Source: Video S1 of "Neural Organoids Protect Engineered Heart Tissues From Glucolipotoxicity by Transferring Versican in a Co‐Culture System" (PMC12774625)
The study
The authors build 3D engineered heart tissues (EHTs) and neural organoids, culture them separately or together in normal or high glucose/fatty acid medium, and test whether one tissue affects the other.

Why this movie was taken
It is part of the basic description and quality check of the rat EHTs, before any high glucose/fatty acid treatment or co-culture is described. Cardiac cells from 1-day-old Sprague-Dawley rats, enriched for cardiomyocytes, were mixed into a fibrin/Matrigel hydrogel (1.2 million cells), cast in a PDMS mould and anchored to a rectangular nylon frame (inner opening 11.7 × 7.8 mm). EHTs were usually cultured 7 days before experiments; the age of those filmed is not stated. Ordinary light view, single panel, no fluorescent marker. White arrows and the label "EHTs" point to two pale horizontal strips attached to the frame; label and arrows are overlays. No electrical pacing or drug is mentioned for this movie. No clock or scale bar is visible; frame interval, playback speed and temperature are not given. The camera may be hand-held, so whole-image shifts may not be tissue movement.

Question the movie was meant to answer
What mechanical activity, if any, do the EHTs show without stimulation?

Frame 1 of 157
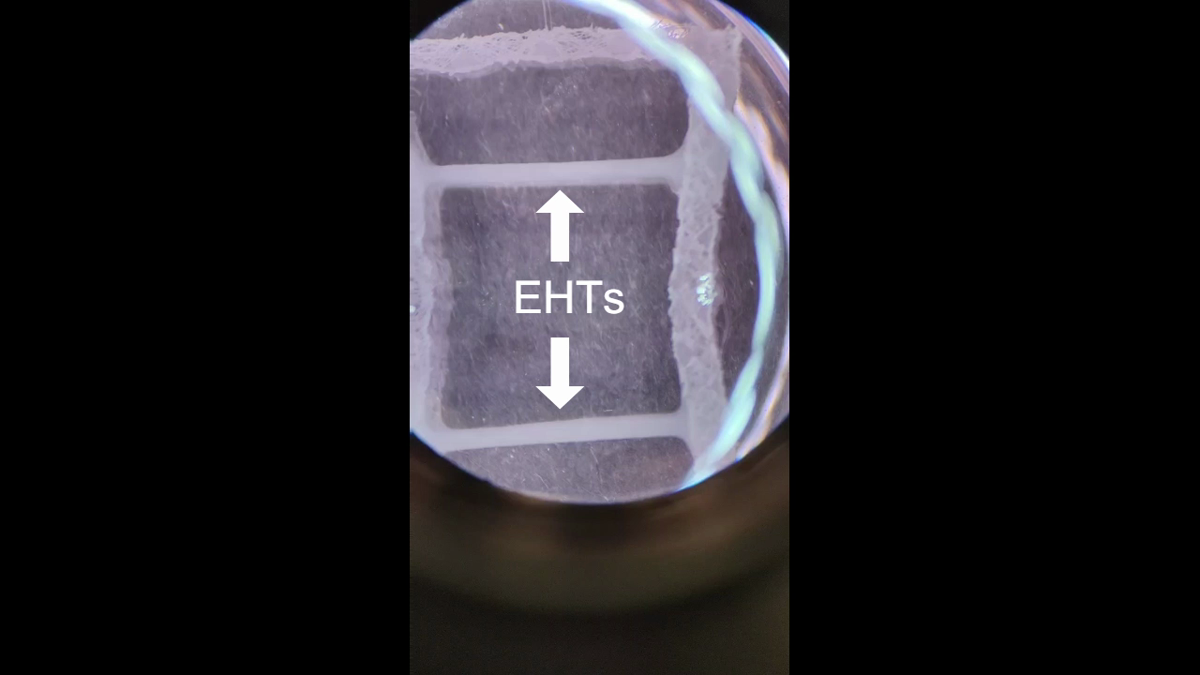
Each EHT is a small strip of neonatal rat heart muscle: cardiomyocytes, with some residual non-muscle cells likely, embedded in fibrin and Matrigel and held at both ends by a nylon frame. In engineered tissues like this, cells pull on the fibrin, squeeze it into a dense cord and, because the ends are fixed, align along the line of tension. Neonatal cardiomyocytes can also depolarise spontaneously. Gap junctions pass the action potential from cell to cell, calcium enters and triggers further release from the sarcoplasmic reticulum, and the sarcomeres shorten together. The movie asks whether these tissues beat this way without pacing. Force would act along each strip, so a beat should tug the flexible frame inward or shift the strip relative to it, whereas camera shake would move everything together.

Here both EHTs are continuous, straight and apparently taut, with smooth edges and ends that flare into the frame. That shape fits a gel compacted by its cells while firmly anchored, and the even, pale scatter suggests dense tissue without obvious tears. Individual cells and sarcomeres are not resolved, so alignment remains an inference. One frame cannot separate resting tension from active contraction; this is the reference position for any beat.

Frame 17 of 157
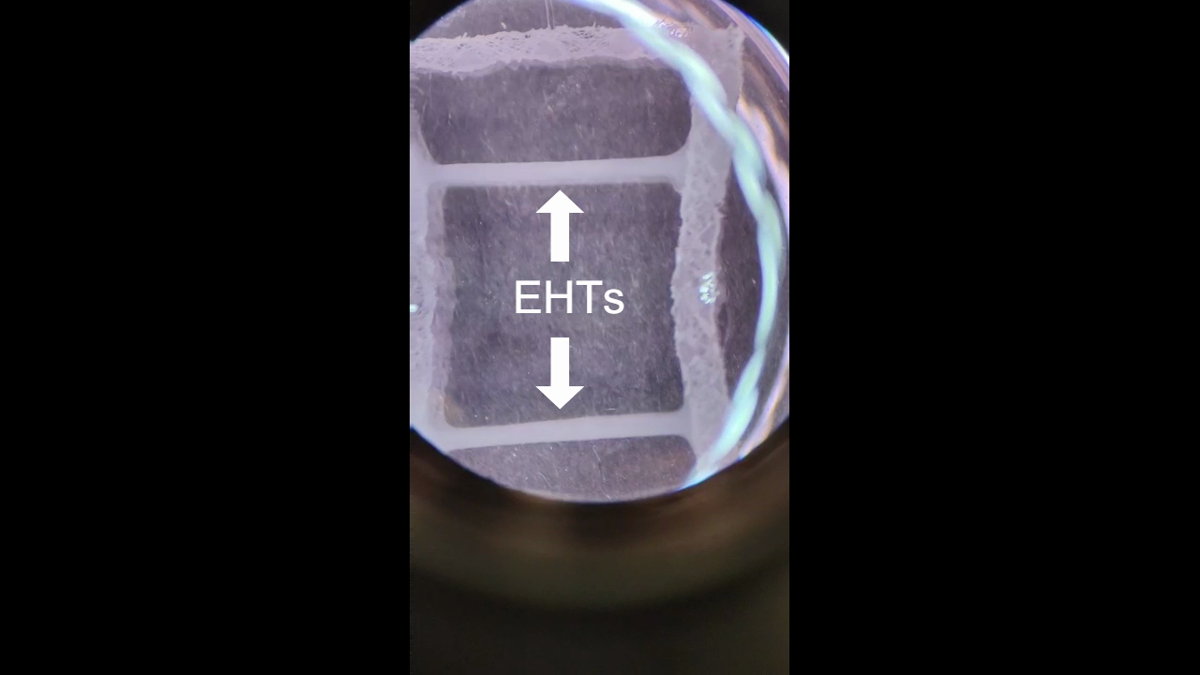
Neither EHT shows a clear beat over this interval. Both strips keep their straight, taut outline and stay joined to the frame, and the distance between their anchored ends does not visibly shorten and recover. The strips and both side bars of the frame instead creep slightly in the same direction. Camera drift or the whole construct shifting in its dish explains this better than muscle shortening, which should pull the opposite anchors toward each other.

The absence of a visible twitch does not mean the cardiomyocytes are silent. They may be in the relaxed phase between spontaneous action potentials, with calcium pumped back into the sarcoplasmic reticulum and the cross-bridges mostly detached. Alternatively, with the ends held, a beat may develop force almost isometrically and move the tissue too little to see here. The unchanged shape mainly reflects steady passive tension in the compacted, cell-filled gel.

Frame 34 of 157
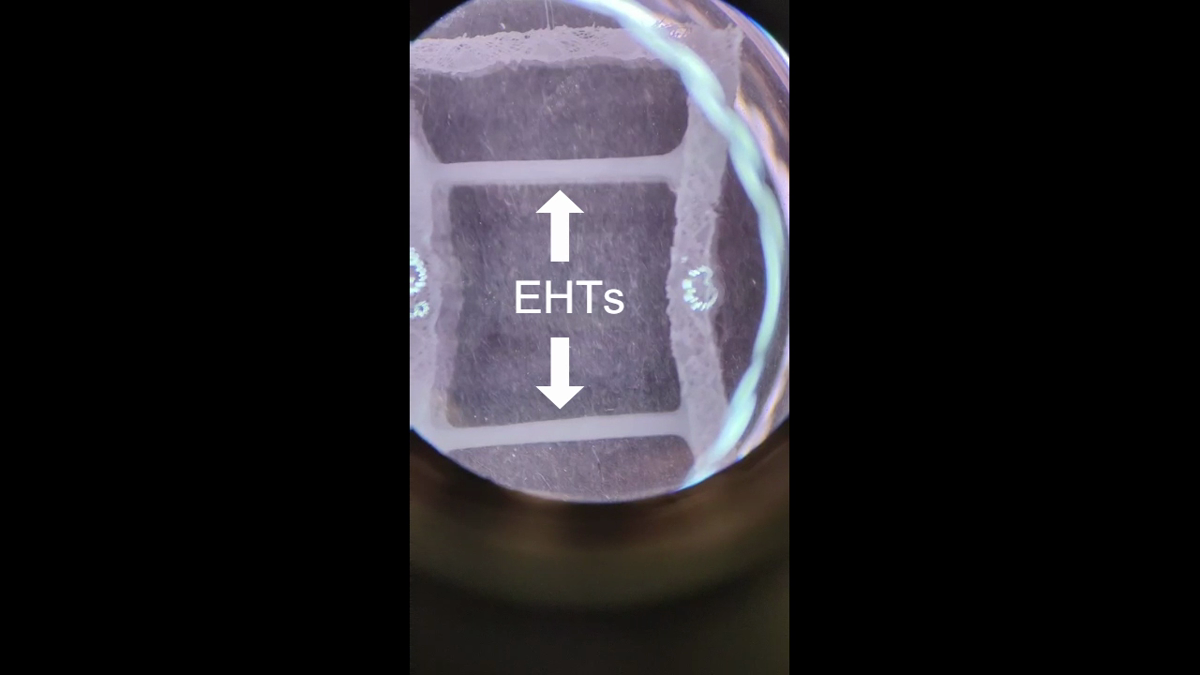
The heart tissue now contracts without pacing. The anchors hold still until about frame 29. From frame 30 the two side bars move toward each other while the frame's end bar does not, and glints change on both bars, as expected if they tilt. Opposed motion argues against camera drift and corrects my earlier suggestion that a beat might be too isometric to see: the frame yields.

Probably a spontaneous action potential has spread through gap junctions, raising cytosolic calcium so that cross-bridges cycle together. Many cardiomyocytes must shorten nearly in unison to bend the nylon, and the matrix and attachments transmit that force without visible slipping or tearing.

The pull is uneven. The opening has narrowed by about 4% beside the strip nearer the visible end of the frame but only about 2% beside the other. The near-end strip may be doing the work, with the bending bars carrying the other strip's ends along, or the frame may be softer there. Relaxation has not yet appeared; recoil of the bars would confirm a twitch.

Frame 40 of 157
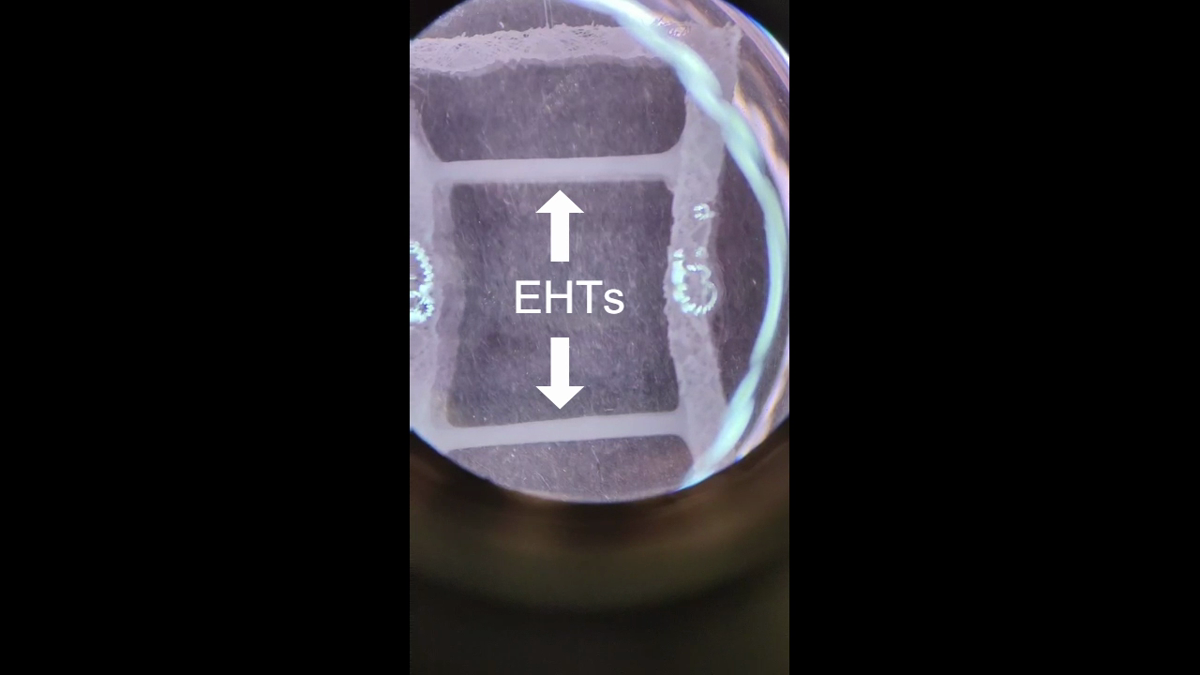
The heart tissue is still shortening, but the contraction slows toward a peak. Both anchor bars draw a little further together, by about equal amounts, and the steps get smaller toward frame 40. The glints on both bars spread and then settle in step, consistent with bars tilting under load.

This fast-then-slow course is what muscle pulling on a spring should give: as the nylon bends, its restoring force rises until it balances the cross-bridges. Cytosolic calcium is probably already falling by then, as in other cardiac muscle, where force outlasts the calcium peak.

The near-end strip has now shortened by about 6% and the other by about 3%, the same two-to-one ratio as when the beat began. The near-end strip also looks 1–2% thicker than at rest, as shortening muscle of constant volume should, while the other has not thickened. That favours the near-end strip as the active one, although a softer frame on that side would also make the motion uneven. Both strips remain straight and attached. Recoil has still not begun, so a complete twitch is not yet shown.

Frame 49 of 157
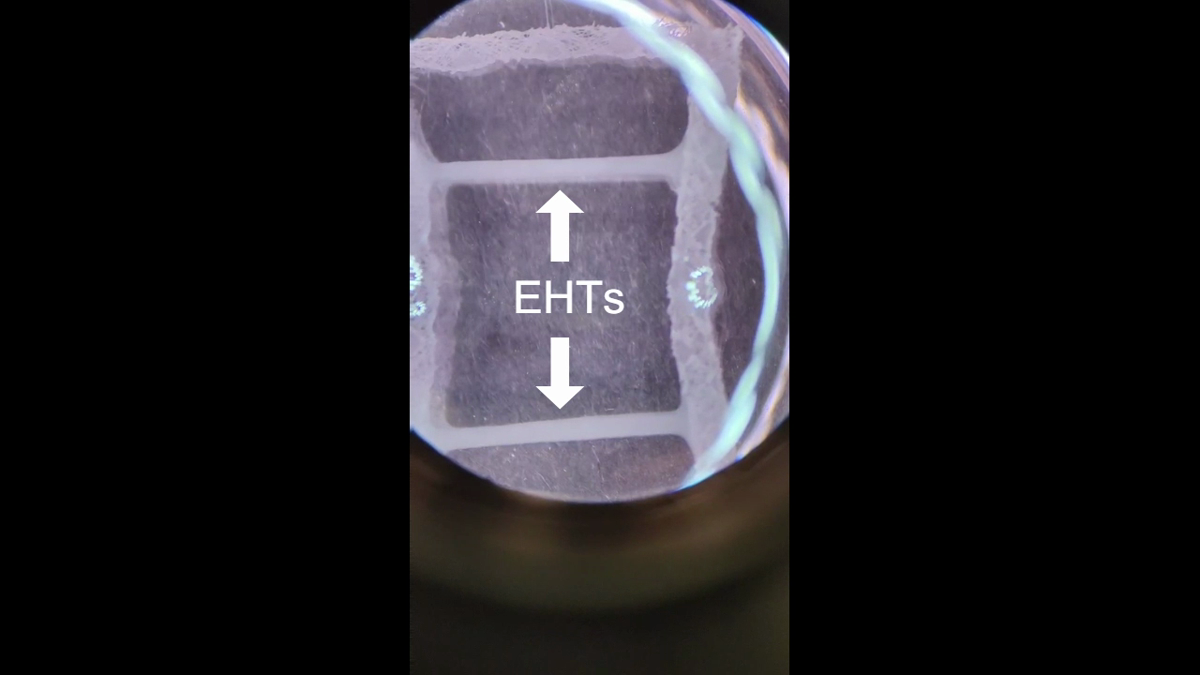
The heart tissue now relaxes, so the movement is a spontaneous twitch. It holds near peak shortening until about frame 45, then lengthens with gathering speed. The two anchor bars move apart, and the glints on both bars shrink together as they tilt back. This opposed outward motion rules out simple camera drift. By frame 49 roughly half of the shortening has been undone.

Muscle cannot push its anchors apart, so the bent nylon is probably restretching the strips as their force fades. Underneath, calcium is likely being pumped back into the sarcoplasmic reticulum by SERCA and out of the cells by sodium–calcium exchange, which is relatively prominent in neonatal cardiomyocytes. Troponin then switches off and cross-bridges detach.

The opening widens by about 3% beside the near-end strip and by half as much beside the other, repeating the ratio of the contraction. That fits one strip pulling and then letting go while the bars carry the other along. Recoil is unfinished, and whether beats recur remains open.

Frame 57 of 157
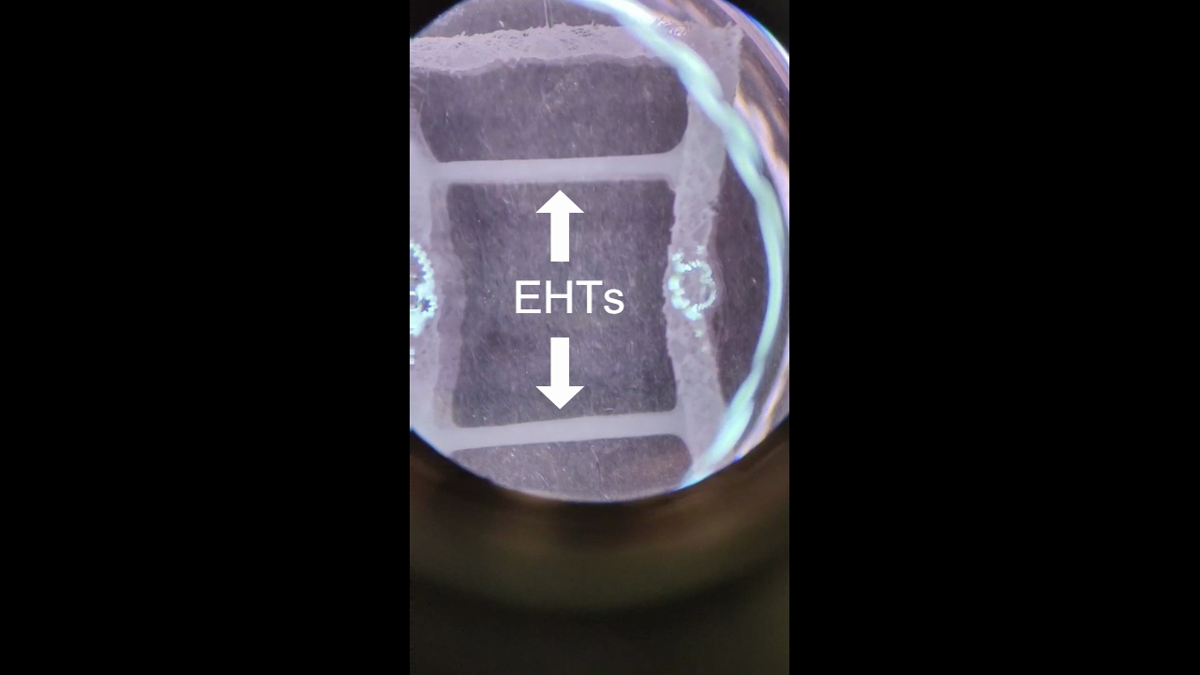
The other strip now twitches, before the near-end strip has finished relaxing, so the two EHTs beat separately. Recoil of the first beat is cut short at about frame 51, with the near-end opening still about 2% narrower than at rest. The bars then swing inward again, but the ratio has reversed: by frame 57 the opening is about 6% narrower beside the other strip and only 4% beside the near-end one. The glints spread along the bar toward that other strip, which has also thickened slightly, while the near-end strip has thinned back.

A softer frame on one side cannot explain a ratio that flips between beats, so this settles my earlier doubt: the near-end strip drove the first twitch and the other strip drives this one. Each probably has its own pacemaker-like cells, with no effective electrical path across the nylon. The second strip's cardiomyocytes had not visibly contracted before, so the short gap of about 20 frames does not measure how fast heart cells recover.

The frame still couples the strips mechanically, and this beat begins while the recoiling bars are restretching the tissue. In neonatal and fetal murine cardiomyocyte cultures both stretch and its release briefly raise beat rate (PMC9541716), so a mechanical nudge is possible; coincidence would look the same.

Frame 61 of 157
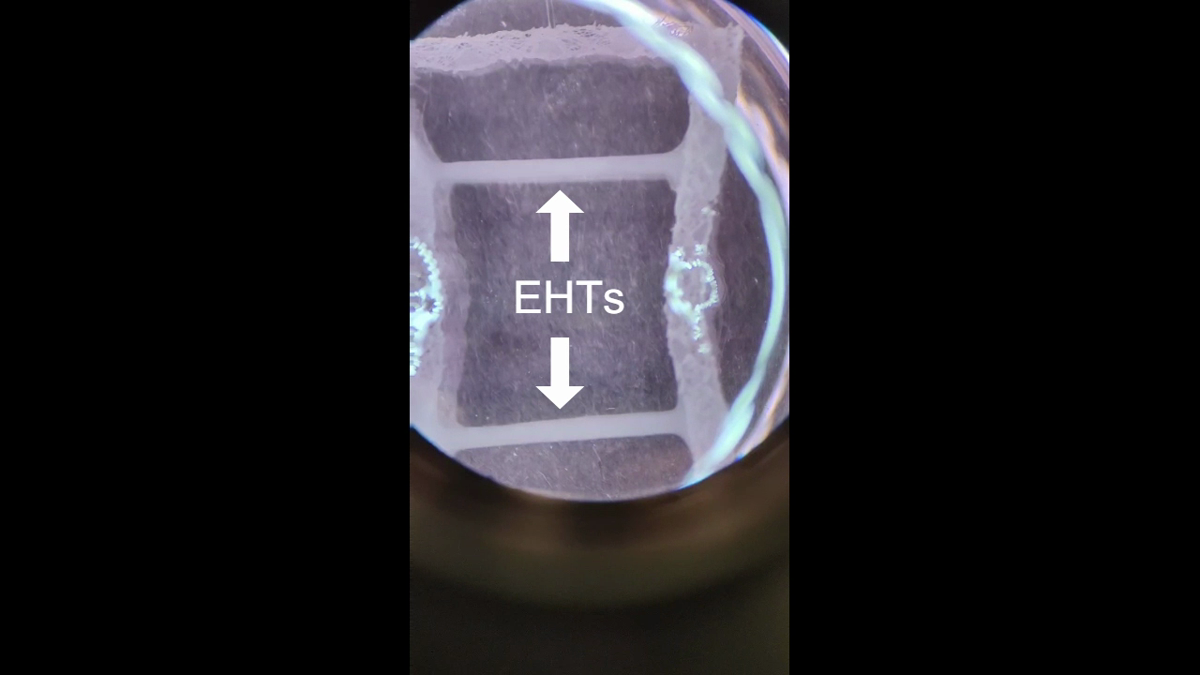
The second strip finishes its shortening and settles near a peak. Its anchors close by another 1–2%, both bars moving inward by similar amounts, and by frame 61 almost stop. The glints on both bars spread until about frame 61, so the muscle is holding against the bent nylon and recoil has not begun.

This repeats the fast-then-slow course of the first beat, as expected when different muscle pulls on the same spring. The strip has shortened by nearly 8%, more than the roughly 6% the near-end strip managed in its own beat. It may be stronger, or the bars may bend more easily at its anchors. During the hold, cross-bridges are probably still cycling, but their summed force roughly balances the frame's recoil, even as calcium starts to fall.

The near-end strip's ends are drawn about 5% closer, yet it is no thicker than at rest, so it is probably being carried passively. Both strips remain straight and attached, with no visible slippage under load.

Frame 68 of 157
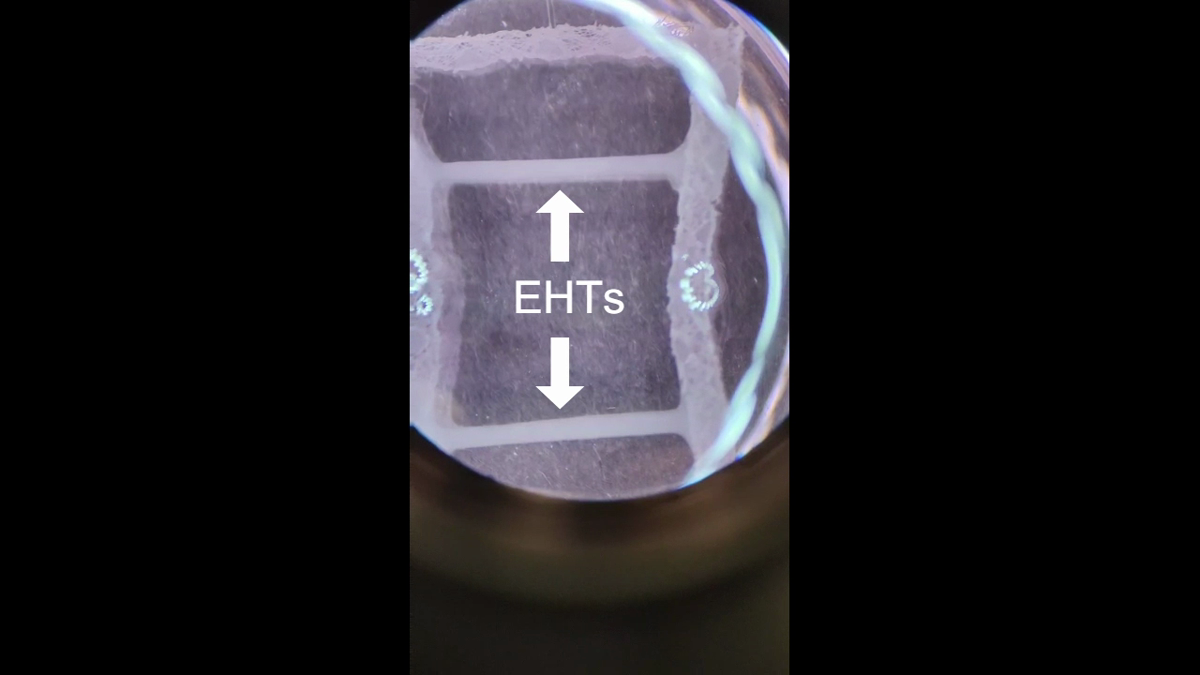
The second strip begins relaxing from its twitch. It holds near peak shortening through about frame 63, then lets go with gathering speed. The glints on both anchor bars shrink from about frame 65 and are small rings by frame 68, as the bars tilt back. The opening widens by about 3% beside the active strip and 2% beside the near-end one, so the ratio of this beat's contraction holds in its release. Neither strip sags or detaches, so both remain under passive tension as active force fades.

The slow start fits muscle in which calcium is probably already being cleared, but enough cross-bridges remain attached to resist the bent nylon. As more detach, the frame's recoil restretches the tissue faster.

From onset to clear release took about 14 frames here, against about 16 for the near-end strip's beat. The two strips therefore contract for similar times, the near-end one perhaps slightly longer; one beat from each cannot show whether the difference is real. Recoil is not yet complete.

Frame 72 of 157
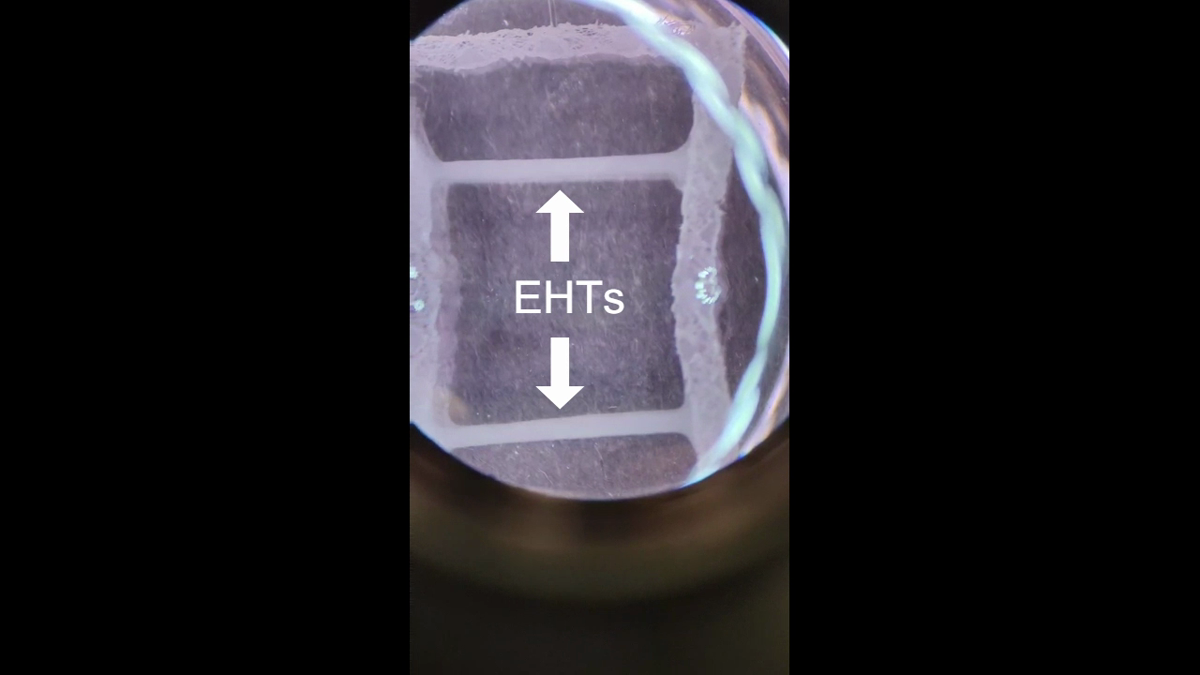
The second strip continues relaxing from its twitch but has not reached resting length. The anchor bars swing apart again, widening the opening by nearly 3% beside it and 2% beside the near-end strip. The whole view slides slightly, but the bars part relative to each other and to the dish floor, so this is recoil rather than camera drift. The glints on both bars keep shrinking. About a quarter of the beat's shortening remains at frame 72, and both strips stay straight and attached.

Recoil should taper from here as few force-bearing cross-bridges remain and the nylon has already released most of its bend. The final balance is probably between the frame's remaining pull and passive tension from fibrin, Matrigel and titin, with fluid drag perhaps slowing the approach.

Underneath, the sarcoplasmic reticulum is likely refilling and sodium channels recovering in this strip. The near-end strip has meanwhile stayed passive, its cells already relaxed from the first beat. No third beat has begun. With one onset from each strip so far, no interval within a strip has been seen and the rhythm of neither can be judged.

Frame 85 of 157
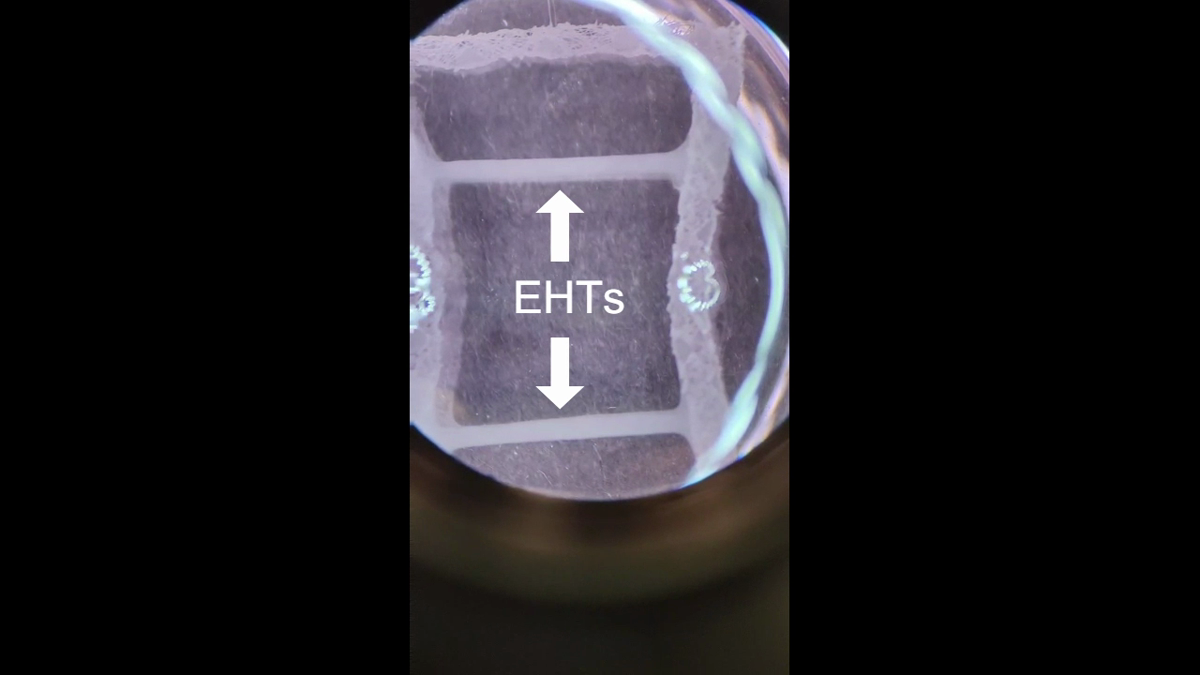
The same strip fires again, giving the movie's first interval within one tissue. Recoil from the second beat tapers until about frame 78, when the opening and the glints are almost back to where they were before the first beat. The glints then spread slightly by frame 81 and quickly through frame 85, as both bars move inward. By frame 85 the opening has narrowed by about 5% beside this strip and 3% beside the near-end one. That is the ratio of the second beat, not the first, so the near-end strip is again being carried.

Onset falls near frame 80, about 29 frames after this strip's previous onset. The strip spends about half of that time contracted, then several frames recoiling, and only a few close to rest. Its pacemaker-like cells probably drift back to threshold over this time, as sodium channels recover and the sarcoplasmic reticulum reloads; neither can be seen.

This beat starts from near rest, so active pulling by the near-end strip is not needed to trigger it. The near-end strip has not fired since its beat near frame 30, so the two rhythms clearly differ. Both strips remain straight and attached as load returns.

